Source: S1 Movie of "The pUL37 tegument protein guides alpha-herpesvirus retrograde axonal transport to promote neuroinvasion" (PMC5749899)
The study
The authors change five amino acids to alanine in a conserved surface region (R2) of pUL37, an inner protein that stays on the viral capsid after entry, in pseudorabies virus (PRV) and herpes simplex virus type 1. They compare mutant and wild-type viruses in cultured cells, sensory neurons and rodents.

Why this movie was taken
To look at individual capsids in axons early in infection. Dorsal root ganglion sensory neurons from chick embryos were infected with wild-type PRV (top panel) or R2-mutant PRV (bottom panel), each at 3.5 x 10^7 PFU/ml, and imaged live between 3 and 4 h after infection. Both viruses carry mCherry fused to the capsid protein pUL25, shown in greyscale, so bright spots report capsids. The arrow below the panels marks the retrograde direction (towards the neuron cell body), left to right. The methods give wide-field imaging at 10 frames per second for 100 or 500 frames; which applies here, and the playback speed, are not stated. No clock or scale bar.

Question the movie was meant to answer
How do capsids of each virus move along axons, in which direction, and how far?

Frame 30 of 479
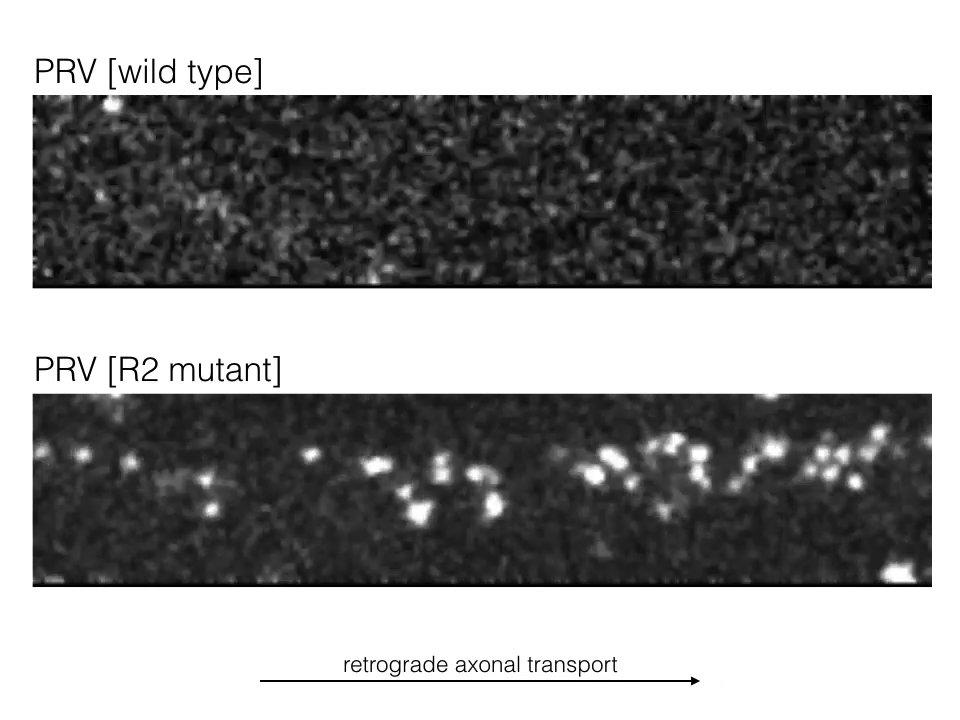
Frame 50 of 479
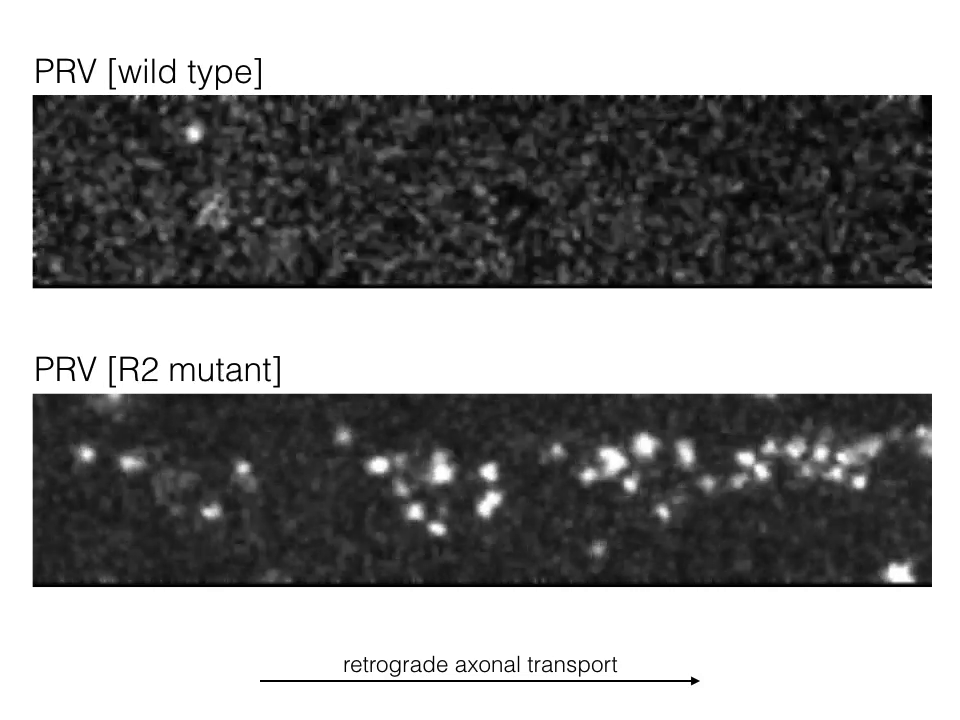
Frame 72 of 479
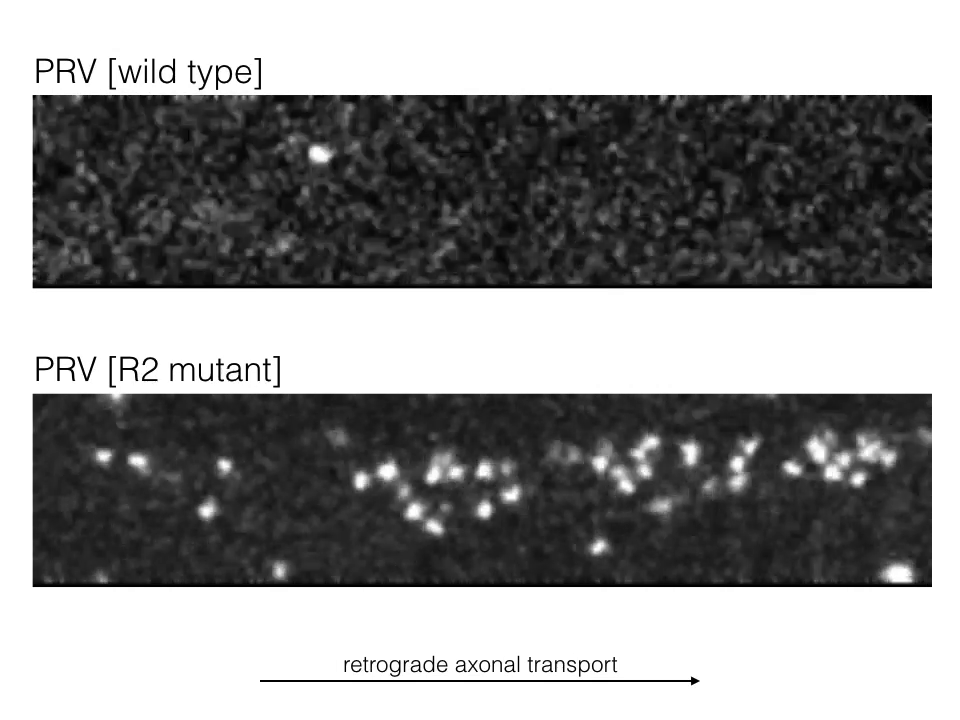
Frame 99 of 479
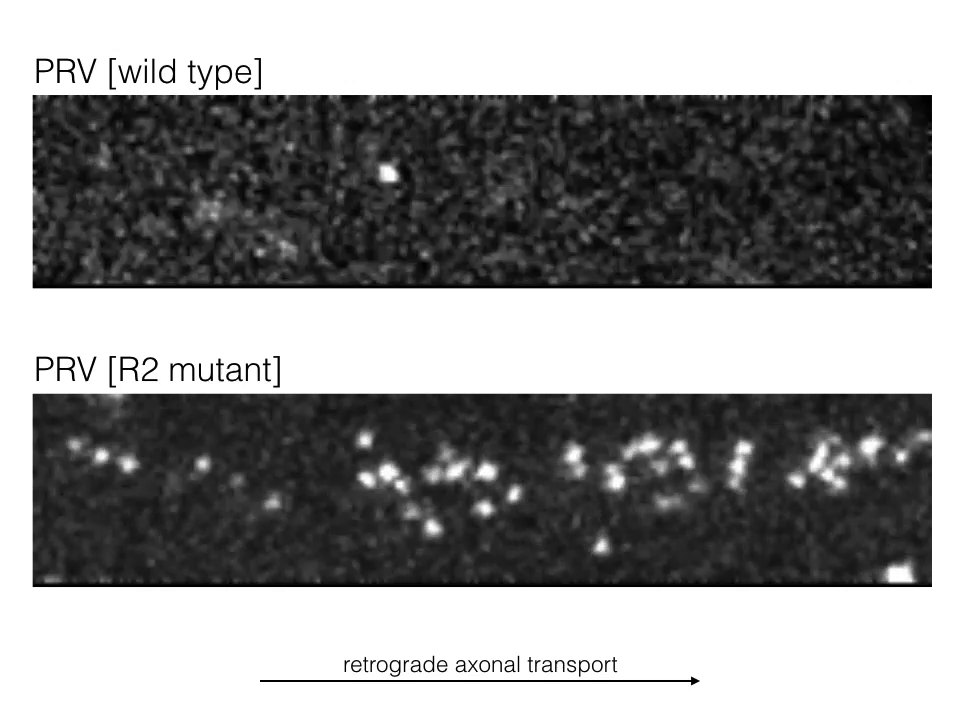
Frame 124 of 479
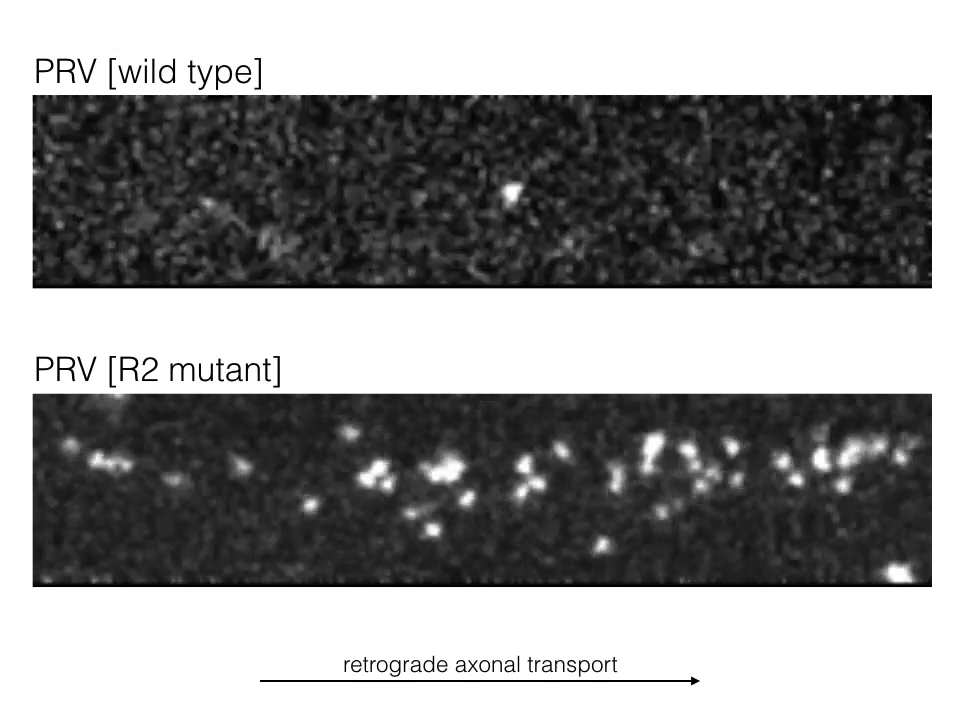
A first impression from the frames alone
Mutant capsids run away from the soma at wild-type speed, but run toward the soma about half as fast. Seen: the longest steady mutant runs go away from the soma (about 104-144, 314-344, 428-460) at about 0.006-0.008 of the segment per frame. Wild-type retrograde runs, estimated from spot positions (110-123, 260-274, 301-322, 328-337), fall at about 0.006-0.008. The two mutant retrograde runs measured were only about 0.003-0.004. So the mutant may not be a symmetric, unbiased mover: the kinesin direction looks fast and the dynein direction slowed. Inference: R2 may lower the drag that active kinesin puts on dynein, not only decide which motor wins. Established elsewhere: incoming capsids can engage both motor types. Alternatives are few runs, swapped identities in the crowd, a different scale or frame rate in the two panels, or dynein obstructed by crowding.

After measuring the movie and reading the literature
Mutant capsids run slower toward the cell body
In the one mutant-infected nerve fibre shown, only 1 of 46 virus-capsid runs toward the cell body was fast, against 17 of 29 runs away from it and 6 of 15 normal-virus runs toward the cell body in another fibre; with one fibre of each, whether the mutation causes this is untested.

Untested first: the movie holds one axon per genotype and no motor was perturbed. The other movies cannot repeat the measurement, so what follows describes two axons.

Incoming herpesvirus capsids carry dynein, which takes them to the cell body, and kinesin, which takes them away. The source paper shows that mutating the R2 patch of pUL37 turns sustained inward travel into 'ping-pong' motion with no net progress. The first reader added that mutant inward runs are slow while outward runs keep wild-type inward speed.

The asymmetry is in the pixels. Only 1 of 46 mutant inward runs reaches 4.5 px/frame, against 17 of 29 outward and 6 of 15 wild-type inward runs. Grouped into probable capsids, mutant inward speed is 0.58 of outward (0.50-0.70) and 0.63 of wild type (0.53-0.74); these intervals do not cover variation between axons. It is not explained by pauses, position or time, lateral swaps or detector direction.

Several results weaken the comparison with wild type. The unweighted ratio is 0.75 with an interval reaching 1.02. In laterally smooth paths the gap shrinks to 3.02 versus 3.51, p=0.042, and for long runs its p-value ranges from 0.019 to 0.22. Probable reversals by one capsid are slower inward in 7 of 9 pairs, p=0.055. Spot sizes differ between panels, and only 8 of 16 planted spots, and 1 of 4 slow outward ones, were recovered.

The cause is undecided. A kinesin-dynein speed difference can be ordinary motor behaviour that wild type hides by rarely running outward. Drag from an active kinesin is plausible: opposing motors slow each other in vitro, and later work is cited as showing pUL37 regulates kinesin-1. But outward runs are not slowed, and the paper's plots disagree: time fractions near 48% outward and 40% inward with near-zero net displacement imply similar average speeds, and the HSV-1 mutant reaches about +25 um in 10 s (read off plots). PRV mutant displacements ending near +8 um fit slowing or reversals alike.

The paper shows the phenotype and kymographs but, in the passages and figures read, no inward speed for the mutant; Fig 5 scores composition, Fig 6 egress, S1 Fig circuits. The two most relevant later papers could not be opened. What is new is the speed by direction in this axon. Re-measuring existing kymographs by direction over many axons, then with kinesin-1 depleted, would decide.

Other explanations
1. Loss of R2 lets kinesin drag on dynein (about 22%). For: slow retrograde runs are continuous; 7 of 9 probable reversals are slower retrogradely; opposing motors slow each other in vitro (PMC9545524); PRV R2 displacements in Fig 4B stop near +8 um, WT mean about 11. Against: reversal test p=0.055; outward runs not slowed, so drag would be one-sided; Fig 4B does not separate speed from reversals; HSV-1 R2 reaches about +25 um and only about -14 um, the opposite asymmetry. Needed test, kinesin-1 depletion, cannot be run here.
2. Crowding slows dynein (about 10%). Against: retrograde speed is 2.55 in the sparse stretch (7 runs), and anterograde runs cross the crowd fast.
3. Fewer or less active dyneins, without drag (about 10%). Not separable here.
4. Detection, scale, timing or identity-swap artefact (about 8%). Against: time-reversal, noise statistics, smooth-path subset. For: different spot diameters; slow anterograde runs under-detected; raw frame timing of each panel not stated.

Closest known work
Nearest opened: PMC5749899 (source): same bidirectional R2 phenotype; left as new is only the speed by direction in this one axon. PMC8402756 (opened, passages): review, suggests R2 normally suppresses a kinesin on the retrograde capsid; no ingress speeds by direction in passages read. PMC11323796 (opened, passages): states pUL37 regulates kinesin-1, citing Kim 2024 (PMC11087751) and Pegg 2021 (PMC8675142); both tried, not in the open collection, so prior report there is not excluded. PMC8906396 (opened, passages): US3-null PRV keeps retrograde velocity while number and run length fall; likens this to R2 without measuring R2 speed. PMC9545524 (opened, passages): purified kinesin-dynein pairs move slowly; no virus. PMC2900298 (opened, passages): HSV-1 capsids bind both motors; leaves tug-of-war or coordination open. PMC3808164 tried, not openable.

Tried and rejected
Unresolved pauses: rejected at 6-frame resolution. Detector direction bias: rejected by time reversal. Lateral identity swaps: within-mutant asymmetry remains. Time trend: mutant asymmetry in all thirds. Crowding: not supported, few runs. Different scale: not supported by noise, not excluded because spot sizes differ. 'About half as fast as wild type': narrowed to 0.63 time-weighted or 0.75 unweighted. Not possible: calibrated speeds (no scale), more axons, kinesin depletion, replication in S2/S3.

